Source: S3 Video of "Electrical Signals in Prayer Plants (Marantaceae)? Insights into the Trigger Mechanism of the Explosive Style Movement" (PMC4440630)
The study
In prayer plant flowers the style is held under a hooded staminode and curls up rapidly when a pollinator deflects the trigger appendage. The authors use mechanical, chemical and electrical stimuli, with extracellular voltage recordings, to ask how this movement is released.

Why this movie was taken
It belongs to the chloroform tests; chloroform acts on membranes. Because a free droplet spreads around the style, it was instead delivered through a fine microelectrode and stained with Sudan III (red) to make it visible. The species is Donax canniformis, no genetic modification. The dissected style and hooded staminode, cut above the ovary, are fixed in a chamber and filmed in colour through a dissecting microscope, in a single view. A ruler lies along the bottom; its tick spacing is not stated. No clock is printed and the frame interval is not given. Individual floral parts are not labelled in the frames.

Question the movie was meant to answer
Where does the stained chloroform go, and what, if anything, do the style and hooded staminode do during and after its application?

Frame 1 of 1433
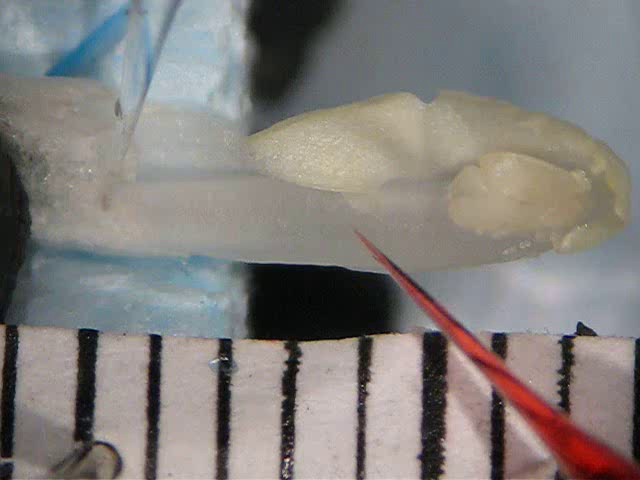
The style is still straight and set: it has not curled, and it lies along the hooded staminode that holds it. I take the long translucent body running from the clamped base toward the flower tip as mainly the style, and the yellowish, opaque, fleshy tissue above it and around the tip as the hooded staminode. The rounded cream body inside the tip is probably the style head or a lobe of the hood; the frame alone does not settle which.

In an intact flower, a pollinator deflects the trigger appendage and the style springs into a curl, exchanging pollen in a single movement that cannot be reset. Other work suggests that the living, turgid style is held under mechanical tension, with rapid water shifts between its cells perhaps contributing to the curl. What releases it is the open question: an electrical signal through excitable membranes, or a direct mechanical disturbance.

Chloroform disrupts membrane lipids, so it could make cells leak and lose turgor, and thereby release the style without any touch to the trigger. The lipophilic Sudan III fills the microelectrode, whose tip lies against or just in front of the mid-region of the style. No stain shows in the tissue, so this is the untreated baseline.

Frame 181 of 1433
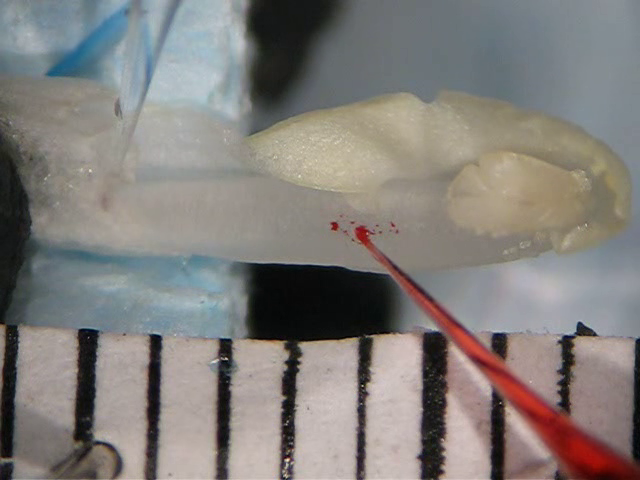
The style has now received chloroform on its mid-region but has not sprung: it stays straight along the hooded staminode, which also keeps its shape. The stained liquid appears at the microelectrode tip between frames 61 and 91 as a rounded, shiny bead. The bead then shrinks, and by frame 151 only Sudan III specks remain, changing little afterwards. They lie in a short band along the style's long axis, toward both base and tip, so the visible application stayed local.

The chloroform probably partly evaporated and partly entered the waxy cuticle and the cells beneath, leaving undissolved dye behind. The specks therefore mark where the droplet wetted the surface, not how far the solvent has penetrated. Any cells it reached could already have leaky membranes, but no whitening, sagging or collapse shows around the specks. Local contact, then, has not released the style at once; a delayed effect, as deeper cells lose turgor, remains possible.

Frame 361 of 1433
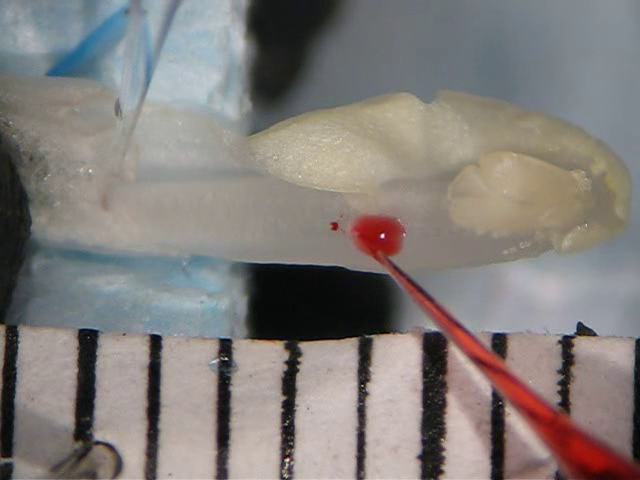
The style stays straight and set through the wait after the first dose, and it is still set as a second dose reaches it. From frame 181 to 331 neither the style nor the hooded staminode shifts, whitens or sags, so the delayed release I left open has not appeared so far. Either too few cells lost turgor to upset the tension along the style, or membrane damage at this spot is not a sufficient trigger; the frames cannot separate these.

Between frames 331 and 361 fresh stained chloroform wells out as a rounded bead at the same mid-region. It covers most of the old Sudan III specks and probably redissolves them, while the speck nearest the base stays outside it. The second dose therefore mostly re-exposes the same patch, where solvent may enter more easily if the first dose extracted cuticular wax. The bead's arrival produces no immediate curl, but its later effect cannot yet be judged.

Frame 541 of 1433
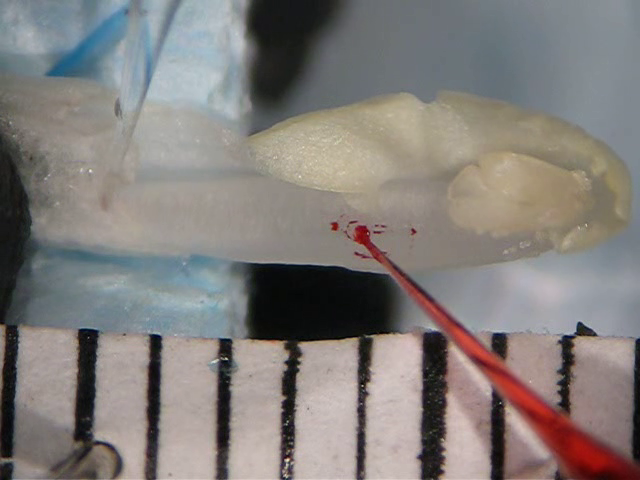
The style has now been through a second, larger dose without being released: it keeps its straight, set form, and the hooded staminode does not move. The chloroform spreads briefly along the style toward the flower tip by frame 391. It then draws back toward the microelectrode between frames 421 and 511, and changes little afterwards.

The retreating liquid leaves Sudan III as short streaks, mostly parallel to the style's long axis. The dye probably settles in shallow grooves between elongated epidermal cells, which would also guide the liquid lengthwise. The streaks stay sharp, with no stained halo in the translucent tissue, so the dye has not visibly spread inward. Chloroform could still have entered without it, while the rest evaporated or withdrew into the microelectrode.

Repeated exposure of this patch has therefore not upset the style's tension so far. With no visible wilting or whitening, the frames cannot show whether deeper cells lost membrane integrity, so a delayed response remains possible.

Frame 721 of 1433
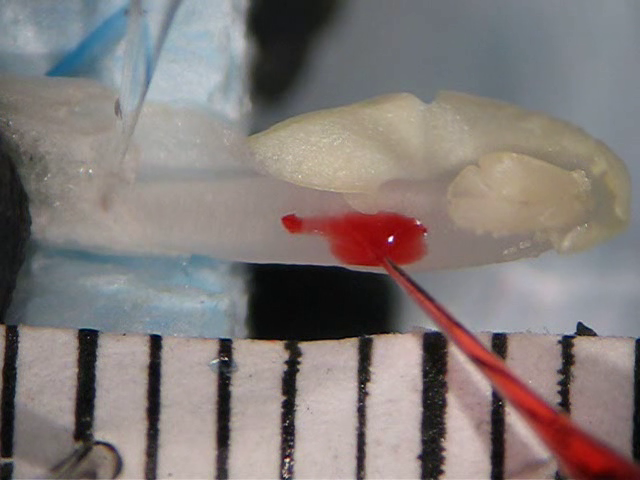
The style now has its largest visible chloroform exposure so far, yet it stays straight and set, and the hooded staminode keeps its shape. A third dose swells at the same mid-region by frame 571 and grows quickly to frame 631. It covers the old Sudan III streaks and sends a thin film toward the base. From frame 661 the film is a narrow arm reaching past the earlier basal speck, while the main drop extends more slowly toward the flower tip and covers the distal speck by frame 691.

The arm runs along the style's long axis, which fits epidermal grooves guiding the liquid. Dye gathers at its end, probably because thin solvent evaporates there while more flows in behind, so this patch need not mark deep penetration.

Previously unstained epidermis is now wetted, and the drop persists, so supply at least matches losses. Wider surface contact has still not triggered the curl; injury beneath the drop is hidden, and a delayed release remains possible.

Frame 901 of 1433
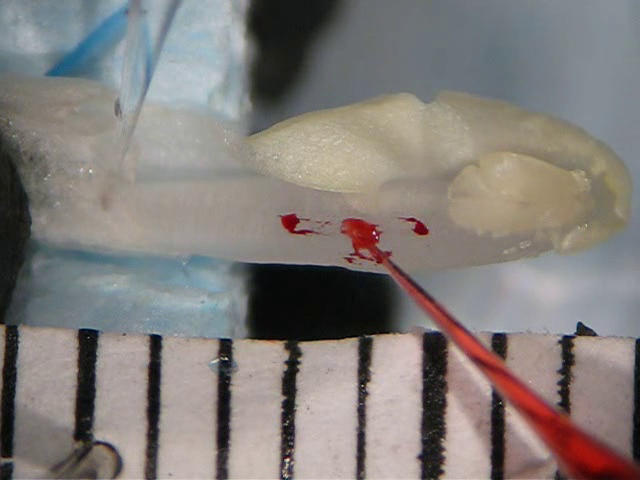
The style has come through its widest chloroform exposure without being released: it stays straight and set along the hooded staminode while the third dose disappears. Losses now exceed supply. The drop shrinks gradually from frame 721 to 841, mostly from its distal side, leaving a narrow arm toward the flower tip that mirrors the basal one. The basal arm then breaks up by frame 871 and the distal arm by 901, leaving a small, still shiny remnant at the microelectrode.

Both arms lie on the same line along the style, which supports lengthwise guidance by surface relief. The dense Sudan III patches at their ends stay in place, as expected if solvent evaporated there and left dye behind. Again no stained halo appears.

The newly exposed epidermis shows no whitening, sagging or collapse. Any membrane damage there has therefore been too shallow or limited to upset the tension so far, or is insufficient to trigger the curl; later release remains possible.

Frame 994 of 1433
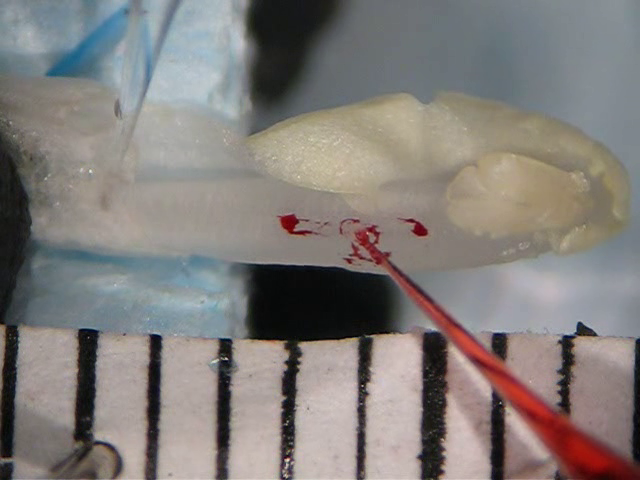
The style has still not curled, and the tissue under the main drop can now be seen: the third dose's last remnant disappears, mostly between frames 901 and 947. The side toward the base clears first, leaving a thin Sudan III outline. The liquid at the microelectrode then shrinks to a small ring around a glossy centre and hardly changes afterwards. Dye left at the rims fits solvent evaporating or withdrawing into the microelectrode.

Between these outlines the tissue is as pale and translucent as its surroundings, without stain, browning or a clear dent. Earlier notes could not exclude gross injury there; it now looks unlikely, although leaky membranes need not be visible.

The free part of the flower stays still until about frame 979. It then rocks very slightly, first away from the ruler and then toward it and the base, style head and hood together. From about frame 988 the microelectrode shaft, motionless until then, also begins to shift. Slow turgor loss or drying would have built up gradually, so handling of the microelectrode is the likelier cause, and nothing here resembles the explosive release.

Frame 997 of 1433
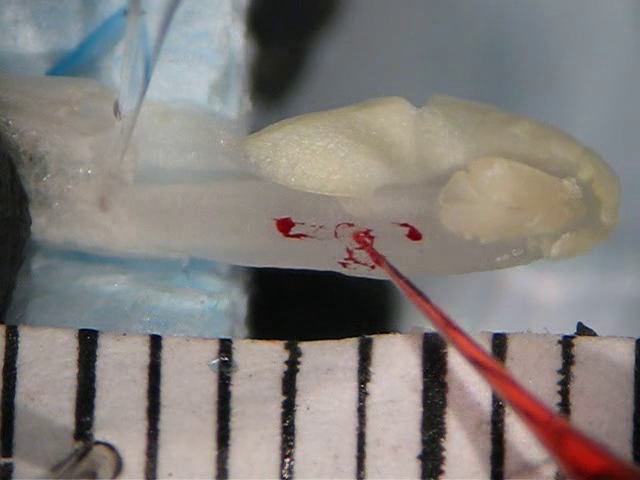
The flower makes its first abrupt movement, after the third dose has largely vanished: within about two frames the part beyond the clamp bends and draws back toward its base and toward the ruler. The displacement is smallest near the clamp and largest at the hood tip; the style head moves by roughly an eighth of a ruler interval. The ruler stays put, so this is not a camera shift but bending of the specimen about its fixed base.

The microelectrode is not a bystander. Its shaft, which started to shift a few frames earlier, moves in the same direction in the same instant, though less far. The Sudan III marks ride with the tissue, and the ring slips slightly against the tip. The flower was therefore probably pushed, or let go, by a tip that had been resting against it.

The style head moves with the hood and no curl is visible, so the held arrangement survives. A delayed effect of chloroform cannot be excluded from timing alone, but a mechanical disturbance explains both the jerk and the moving microelectrode.

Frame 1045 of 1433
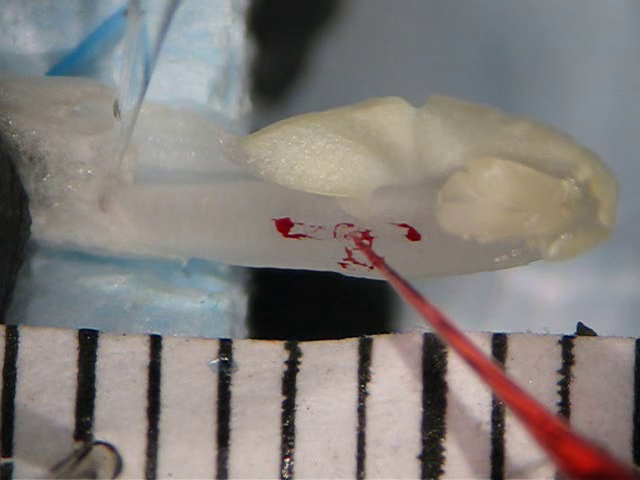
The style does not follow the abrupt jerk with a curl: it stays straight and set in the hooded staminode. The explosive movement, once started, is over within 0.03 to 0.2 s in Marantaceae (PMC6309734), whereas here style, hood and style head keep their arrangement through the whole interval. The jerk was therefore not the start of a release.

What remains is a slight, fading drift of the free part toward its base, a little larger at the hood tip than near the clamp. That fits relaxation of a bent specimen, with slow drying as a weaker alternative. The microelectrode shaft meanwhile keeps shifting in the same direction, mostly before about frame 1020, so it is evidently being moved, and a mechanical cause for the jerk becomes more likely.

No fresh chloroform wells out, and the Sudan III marks keep their outlines and ride with the epidermis. The style's tension therefore appears still to be held after three local doses, although the frames cannot show whether the cells below remain intact or responsive.

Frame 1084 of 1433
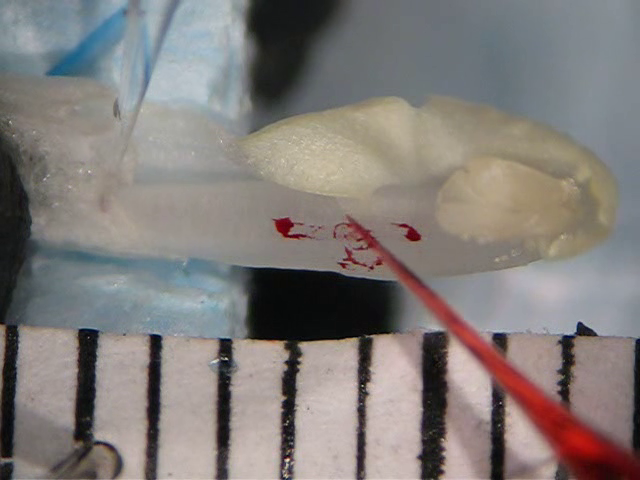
The style stays straight and set while the microelectrode is moved away from its old contact point. Between frames 1045 and 1063 the shaft shifts further toward the base, carrying the tip across the dried ring. From about frame 1074 it swings back the other way, and the tip travels toward the hood lobe, reaching the free edge of a thin, translucent flap below the lobe by frame 1084.

Style, hood and Sudan III marks do not follow either move. The tip is therefore no longer anchored in the tissue; whether it slides along the surface or is lifted clear cannot be told from this single view.

The outlined patch it leaves shows no leaking fluid, dent or browning, which again argues against gross injury. Since the microelectrode is clearly being repositioned, and was already moving when the flower jerked, a mechanical cause for that jerk gains further weight.

No fresh chloroform is visible yet. The new position probably prepares a further dose at the junction of hood and style. Any touch involved was not enough to release the style, as might be expected away from the trigger appendage.

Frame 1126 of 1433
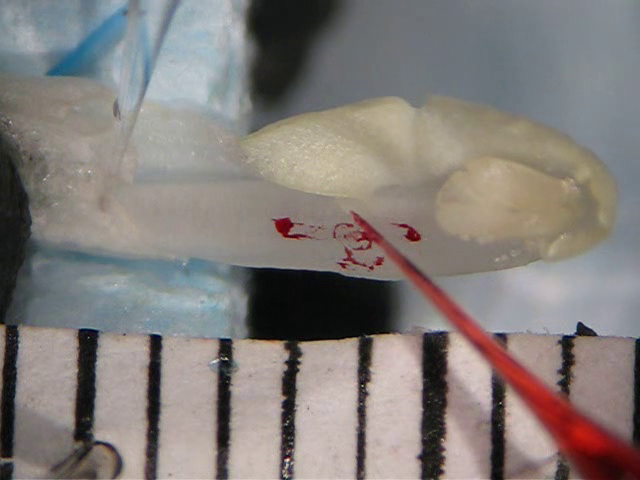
The style stays straight and set, and neither the hooded staminode nor the style head moves, so the tissue does not visibly respond over this interval. Only the microelectrode changes place: it completes its swing by about frame 1090 and then rests, with its tip beside the free edge of the translucent flap under the hood lobe. No bead of chloroform has formed there, and the earlier Sudan III marks neither spread nor smear, so the tip is not dragging wet dye across the surface.

The tissue does not dent or follow the tip, which suggests it is being positioned just above the surface or touches it only lightly. This stillness therefore says little about how sensitive the style is to touch. After a long wait since the third dose, no delayed curl, whitening or further sagging has appeared. Any membrane damage from the earlier doses has probably stayed too local or too shallow to release the stored tension, though a slower effect is still not excluded.

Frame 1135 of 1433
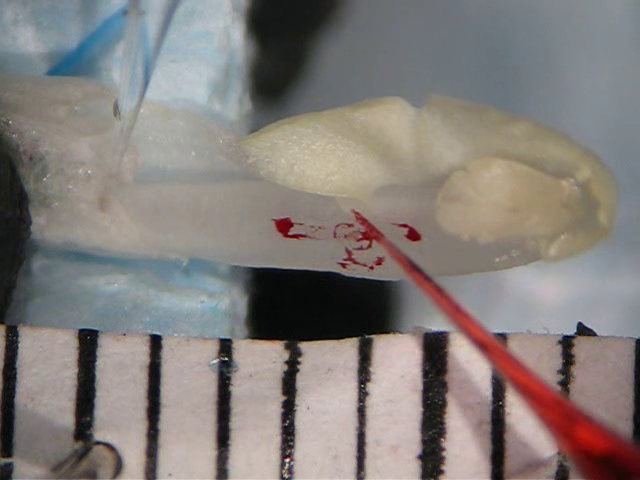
The style remains straight and set, and neither the hooded staminode nor the cream body moves, so the flower does not visibly respond over this short interval. Only the microelectrode may be adjusted again: its shaft shifts very slightly against the fixed ruler while its tip stays near the free edge of the hood lobe. No fresh bead of chloroform has formed there, and the Sudan III marks keep their outlines.

The epidermis at the tip neither dents nor shifts, so there is still no sign that the microelectrode is pressing on or entering the tissue. This stillness therefore tests neither touch sensitivity nor the response of this new site to chloroform. It adds only a little to the time without a delayed curl after the third dose, and serves mainly as a still baseline if another dose follows.

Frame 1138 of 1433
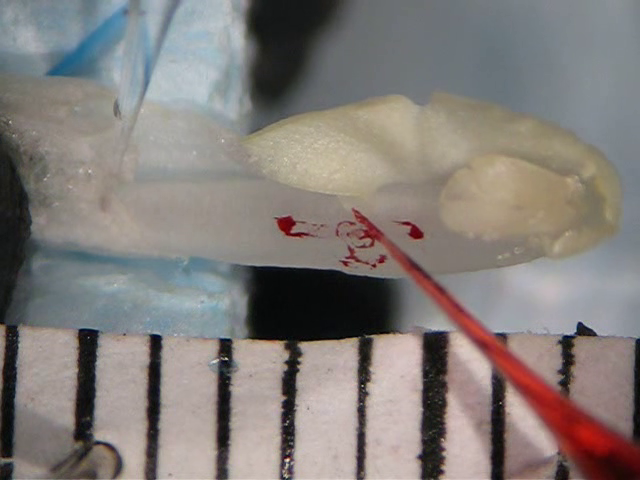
The free part of the flower makes a second abrupt movement, but again the style does not curl. Between frames 1135 and 1138 the style and hooded staminode shift together toward the flower tip and away from the ruler, about half as far as in the first jerk. The displacement is least near the clamp and greatest in the hood and style head, so the specimen flexes about its fixed base. The microelectrode tip stays nearly put while the Sudan III marks ride past it, so the tip is not carrying the tissue firmly along.

The direction is opposite to the earlier jerk toward the base, so the flower recovers part of that displacement. An explosive release should run one way and not reverse. The microelectrode shaft had been shifted a few frames before and moves slightly further now, so a nudge or an elastic slip at the contact is the likeliest cause, although no dent shows it. No fresh chloroform has appeared, so no new dose explains this movement. The style stays set through it, though whether it can still be triggered remains untested.

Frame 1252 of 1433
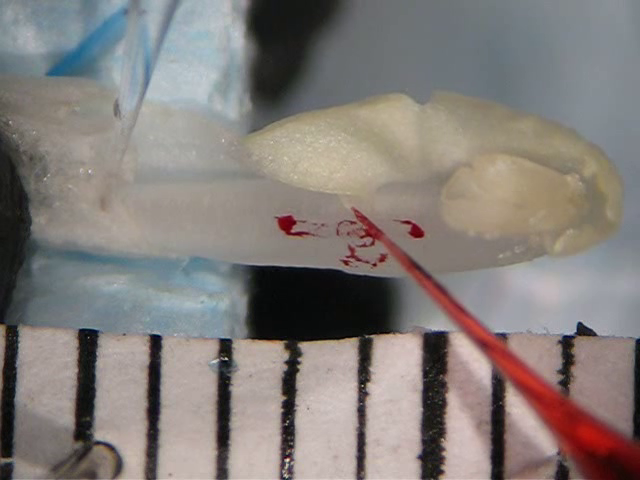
The style stays straight and set after the second abrupt movement, and neither the hooded staminode nor the cream body rearranges. The flower keeps its shifted position instead of springing back, with at most a barely detectable further drift of the free part away from the ruler. This suggests that the specimen settled into a new resting position, as after elastic recoil or a slip at the mount, and that the movement was not the start of a release that then continued.

No new chloroform bead forms at the microelectrode, and the Sudan III marks keep their outlines, so no further dose is visible. The tissue beneath the old doses still shows no whitening, browning or collapse. The longer wait makes a delayed curl from the third dose less likely. It cannot tell whether the underlying cells kept their turgor and membranes intact, or whether the style could still respond to its normal trigger.

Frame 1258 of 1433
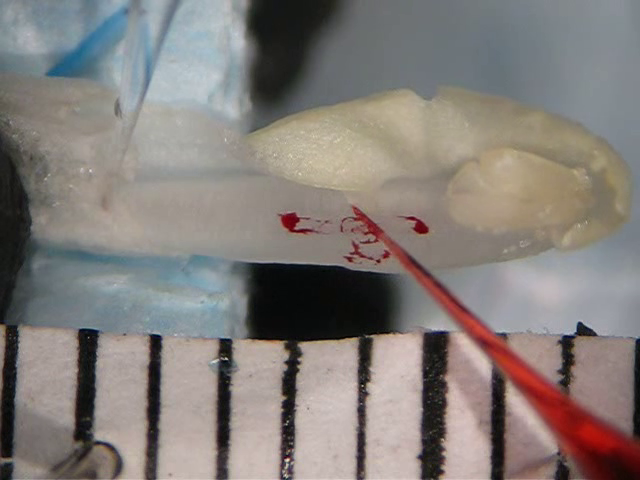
The flower makes a third abrupt movement, and again the style does not curl. Between frames 1252 and 1258 the free part shifts toward the flower tip and away from the ruler, about two thirds done by frame 1255. The shift is small near the clamp and at the basal Sudan III mark and greatest at the hood tip and style head. My suggestion that the specimen had settled was premature.

With this step the flower has returned almost exactly to where it lay before the first jerk. The basal and distal Sudan III marks, which drew slightly together then, are also back at their original spacing. The style has therefore not lengthened or shortened; the specimen tilts slightly in and out of the image plane as it flexes. Stepwise loss of turgor or stored tension would not undo itself in this way.

No fresh chloroform appears. The microelectrode tip stays nearly in place beside the hood lobe while its shaft shifts slightly the same way as the flower. Movements this reversible are best read as elastic bending under a changing mechanical load, with style and hood still in their set arrangement.

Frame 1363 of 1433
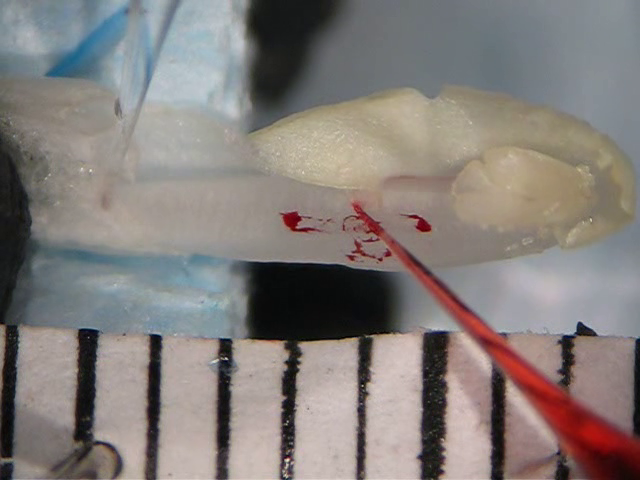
The style now receives a fourth dose at the new site, where chloroform runs into a narrow space instead of beading on the surface. Before any stain shows, between about frames 1333 and 1336, the free part makes a fourth abrupt shift, small and again toward the flower tip, with the shaft near the tip moving the same way. The flower was thus still being loaded mechanically.

Only after about frame 1357 does a diffuse Sudan III blush appear at the tip, within or under the thin rounded flap of the hood. By frame 1363 a stained line runs from there to the style head, along the upper edge of the style where it meets the hood. The old surface marks stay sharp, so the softer stain probably lies beneath translucent tissue, and capillarity along this seam would explain its speed; a puncture is also possible.

The rod between flap and head is probably the exposed upper strip of the same thick style that carries the old marks: in this study's trigger-deflection movie of Donax, that whole translucent column curls. The flap sits where its electrical-stimulation movie labels a needle as close to the basal plate, so solvent may now reach the contact that holds the style. The style has not visibly curled, but contact is too recent to judge a response.

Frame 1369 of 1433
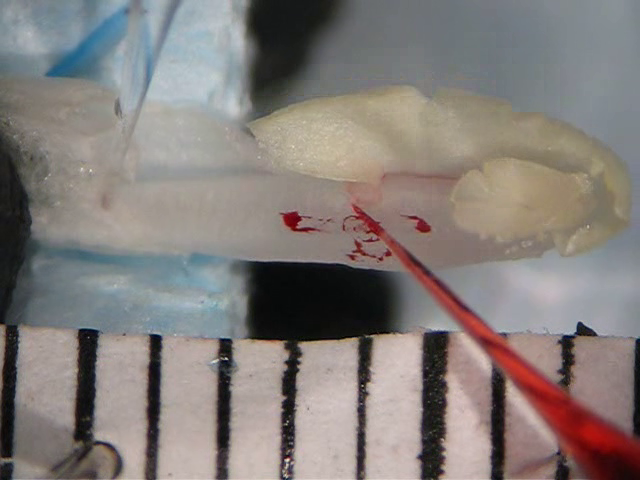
The flower now changes shape for the first time, instead of shifting as a whole. Between frames 1363 and 1369, with much of it done by 1366, the hood arches: its lobe rises while its tip and the style head dip toward the ruler. The translucent style bends with them in a graded way. Near the basal Sudan III mark it stays still, at the distal mark it moves barely perceptibly, and closer to the hood it moves several times more. Tilting at the clamp cannot explain this; the bending starts beyond the marks.

At the same time, chloroform stains a larger, sharp-edged patch in the flap under the lobe, and the lobe's lower corner. This fits liquid filling a gap or permeating thin tissue, though the rising lobe may also expose stain already there.

The style is probably beginning to press out of its hold and to lift the hood, or the hood is losing its grip because solvent has softened it where the two meet. This follows the dose into the seam closely, so chloroform is a stronger candidate than for the earlier jerks. Pressure from the microelectrode, whose tip lies at the same place, is not excluded. No curl of the style is visible yet.

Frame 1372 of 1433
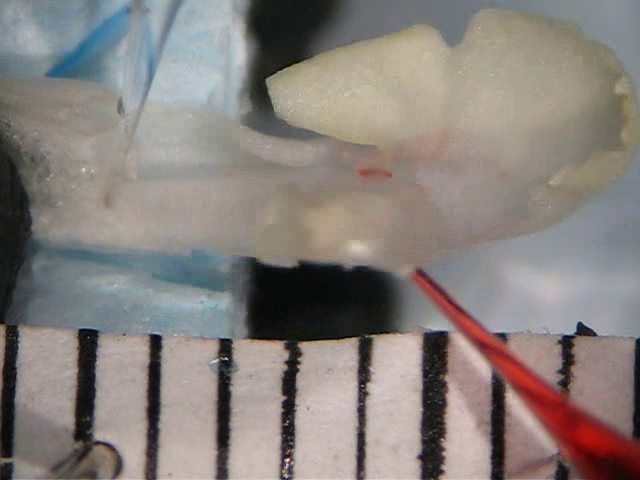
The style is released: within about three frames after 1369 it makes the explosive movement that the surface doses never produced. The style head leaves the hood tip and is thrown back toward the base and toward the viewer, so that it now lies, blurred, in front of the mid-region. A translucent fold beside it marks where the thick style has bent. At the same time the hooded staminode swings open and away from the ruler. In this study's Donax movie, deflecting the trigger gives the same end state without chloroform, so this is the normal movement and not a collapse.

The part of the style nearest the clamp stays straight, as it does there, because only a middle zone bends. The head covers the old Sudan III marks, which fits doses placed on the side that becomes the inside of the curl.

Turgor change alone is too slow for a movement of 0.03 to 0.2 s, and an elastically stretched upper epidermis probably drives it (PMC6309734). Chloroform reaching the seam between style and hood may therefore have loosened the hold or damaged style membranes. The microelectrode shaft shifts aside in the same instant, so needle and flower were probably in contact, and a mechanical release remains possible.

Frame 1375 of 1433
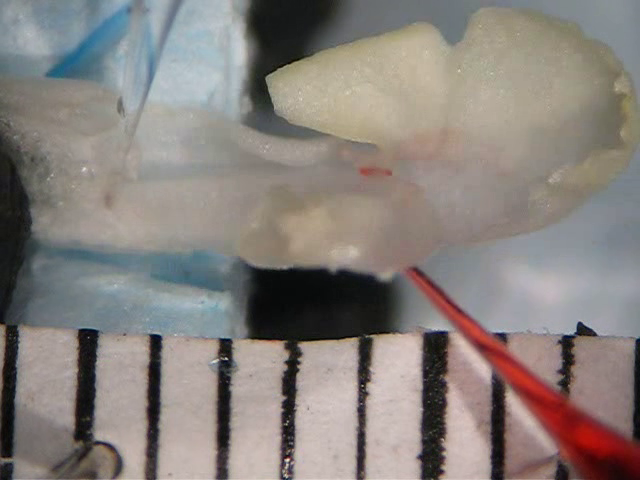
The style is now finishing its explosive movement: most of the throw was over by frame 1372, and only a short remainder follows. By frame 1375 the style head has moved slightly further toward the base, with a more rounded basal edge. Part of its clearer outline may be the compressed image catching up. The translucent bend of the style shows as a rounded fold between the head and the open hood, consistent with a curl toward the viewer.

The fast start and short finish fit stored elastic tension that is largely spent once the style has curled, rather than continuing gradual wilting. The hooded staminode stays open with little further change, so it has probably reached a new balance without the style's pull. Both structures hold their shape, so whatever chloroform did to their membranes has not caused visible general collapse. Neither style nor hood recoils toward the set position, as expected for a one-time release.

